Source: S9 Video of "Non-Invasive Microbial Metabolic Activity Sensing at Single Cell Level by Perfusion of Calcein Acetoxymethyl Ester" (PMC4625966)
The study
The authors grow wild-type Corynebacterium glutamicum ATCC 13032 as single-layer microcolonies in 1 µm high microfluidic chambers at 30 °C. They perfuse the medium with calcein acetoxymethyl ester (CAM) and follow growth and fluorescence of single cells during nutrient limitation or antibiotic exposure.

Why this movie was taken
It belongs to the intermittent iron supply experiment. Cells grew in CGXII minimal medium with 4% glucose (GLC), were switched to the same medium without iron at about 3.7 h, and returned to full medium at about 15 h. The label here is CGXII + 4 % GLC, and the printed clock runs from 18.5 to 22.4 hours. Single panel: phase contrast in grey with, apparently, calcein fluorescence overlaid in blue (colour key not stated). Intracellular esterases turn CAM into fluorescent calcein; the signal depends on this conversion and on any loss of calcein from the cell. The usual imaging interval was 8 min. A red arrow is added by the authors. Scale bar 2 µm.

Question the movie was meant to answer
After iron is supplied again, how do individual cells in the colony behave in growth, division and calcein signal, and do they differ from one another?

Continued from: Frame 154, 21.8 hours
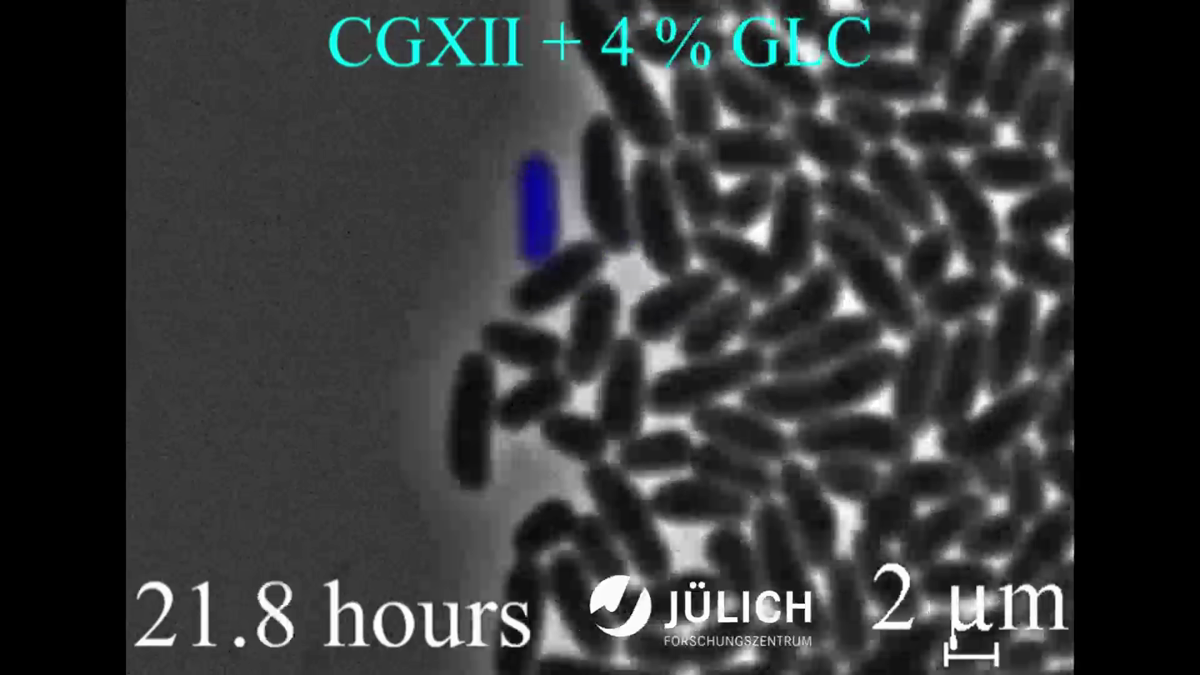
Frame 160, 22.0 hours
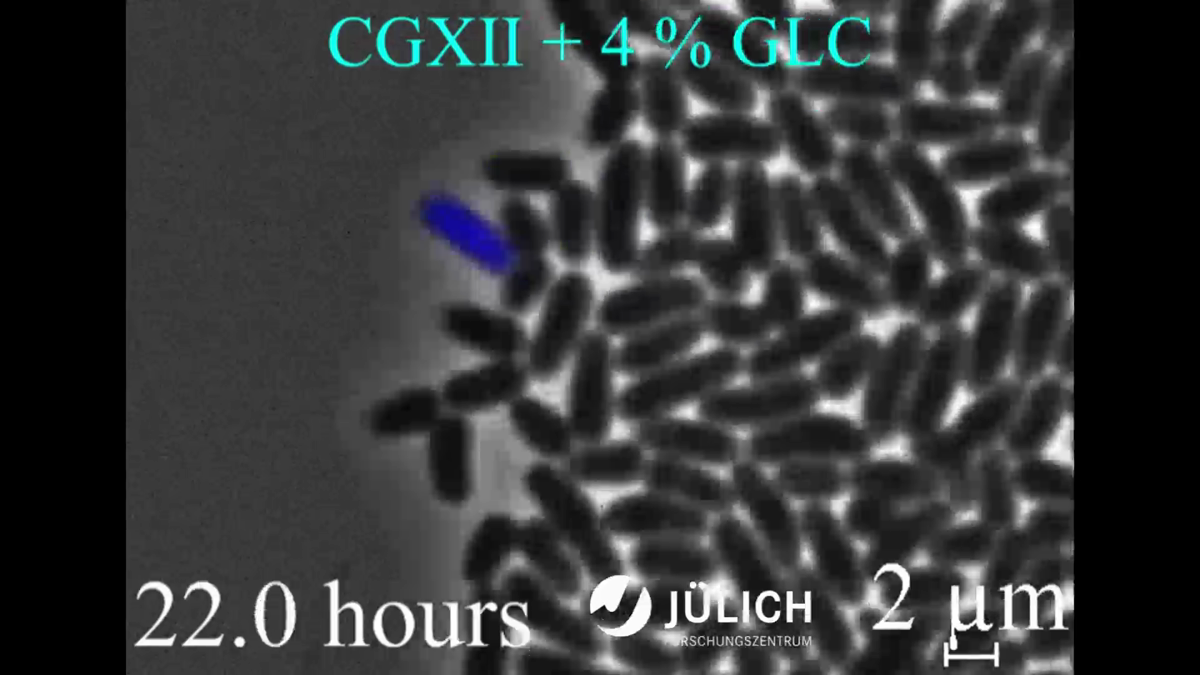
The dark lineage completes another cell cycle beside its arrested relative. Within about one imaging interval, the inner sibling, nearly 5 µm long, becomes two daughters of about 3 µm at roughly a right angle, as expected for a V-snap. It divides about 1.5 h after birth, against 1.9 h for its mother, so recovery may be speeding up, though this is one lineage. The outer sibling now looks like two short cells end to end and has probably divided too; all stay dim.

These divisions probably sweep the bright cell outward by nearly 3 µm and through about 50°. Its inner pole now lies against the middle of the outer sibling's pair instead of an obvious pole, which weakens the case for a lasting wall link. At 3.4 h it remains near 4.2 µm and undivided, and its calcein goes on rising slightly through even this large turn, so the jolt opened no leak.

At the rim, the outer rod left whole at 21.7 h, now about 5.3 µm, also snaps into two daughters.

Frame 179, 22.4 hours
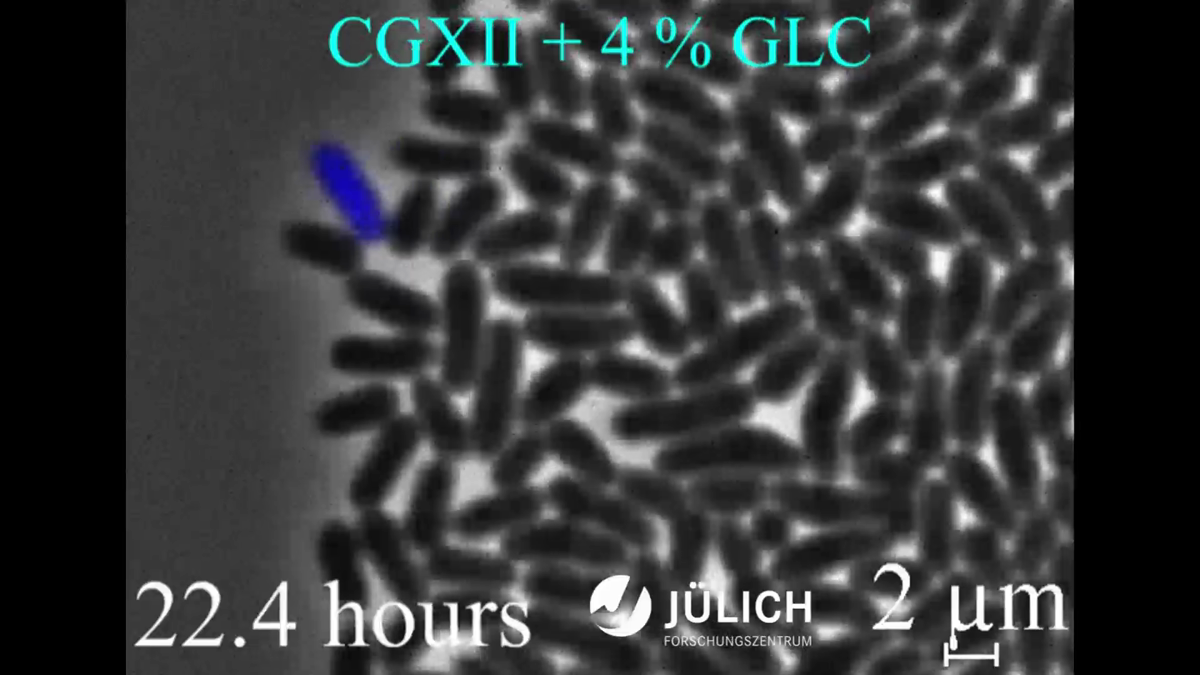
Recovered cells keep growing quickly around the bright cell, which stays arrested to the end of the movie. Three rods just behind the rim lengthen from about 4 µm to about 5 µm in 0.4 h without dividing. Continued at that rate, they would double in a little over an hour, faster than the roughly 1.7–1.8 h implied by the 0.38–0.41 h⁻¹ measured in glucose minimal medium in batch culture (PMC10128138). Iron-dependent respiration and biosynthesis have therefore probably recovered in these cells. Between 22.2 and 22.4 h another rod there becomes two angled daughters, still dim.

The suspected division of the outer dark sibling is now confirmed: its two cells splay apart beside the bright cell's inner pole. The bright cell swings about 50°, then about 30° back, and moves outward by nearly 5 µm. Such reversals fit passive pushing.

At 3.8 h after birth it remains near 4.2 µm and undivided, and its calcein has climbed back to 80–90% of the 20.1 h peak. Siblings sharing iron and medium thus recovered differently. The high but fluctuating calcein marks an intact, esterase-competent cell that does not grow, and its balance of production and loss can shift either way. Weak export remains likelier than easier CAM entry, but neither is proven, nor is the arrest shown to be permanent.

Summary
*C. glutamicum* rods elongate, build a septum and snap apart into angled daughters, while esterases turn CAM into calcein that accumulates only if loss lags behind. Iron had been back about 3.5 h when the movie began. At 18.6 h the arrowed rod divided and its weak tint nearly vanished as it snapped. Between 18.9 and 19.0 h the longer daughter abruptly gained calcein, and its signal climbed until about 20.1 h. It then fell by 40–50% until about 21.3 h and rose again to 80–90% of the peak by 22.4 h, with length near 4.2 µm and no division throughout. Its dim sister elongated and divided at 20.5 h; one of that sister's daughters divided again by 22.0 h and the other probably by then. Other dim rods divided repeatedly from 19.8 h, expanding the colony and carrying the arrested cell outward. The bright cell stayed intact and kept making dye, but it was not perfectly sealed. Impaired, energy-dependent export is my preferred explanation for its high calcein, and fits the partial calcein efflux reported for growing cells of this species (PMC5007472), but it is unproven.

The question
The movie answers partly. It clearly shows that siblings in shared, iron-replete medium can differ: 20.1 h shows the bright cell beside its dim sister, 20.8 h the same cell undivided after its sister's division, and 21.4 and 22.4 h its continued arrest amid a growing colony. High calcein accompanies non-growth, and low calcein accompanies growth and division. The paper's whole-colony movie of the same colony supports this: cells are bright soon after starvation and dim as they regrow, and by 22.4 h no other cell in view is comparably bright. One such cell in one colony gives no reliable frequency. Nor can the movie separate calcein production, CAM entry and export, prove that iron starvation caused the arrest, or show that it is permanent.

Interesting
First, the longer sister was emptied of calcein at the snap and overfilled 0.3–0.4 h later. Separation may have injured its envelope, or damage or transport capacity may have been unequally inherited. The sequence is clear; its cause is not. Track many sister pairs by pole age, with a membrane-potential dye, a membrane-integrity dye and an export inhibitor.

Second, the arrested cell lost nearly half its signal over about an hour and then regained most of it without growing. Dilution cannot explain the fall, and steady bleaching cannot explain the rise; the dim cells do not brighten with it, so a shared change in CAM or display is unlikely. Export, leak or esterase supply may have fluctuated. Meanwhile the faint tint of rods at 18.5 h is nearly gone by 22.4 h, by dilution, recovering export or both. Quantify raw fluorescence per cell against elongation rate, then withdraw CAM and measure loss.

Third, a nearly 7 µm rod divided at 20.6 h, and its 5 µm daughter divided at 21.0 h. Septation may have lagged behind growth, leaving several division sites to mature in succession. The timing is fairly certain, the mechanism a guess. Image labelled chromosomes, ParB and FtsZ through iron return, compared with never-starved cells.

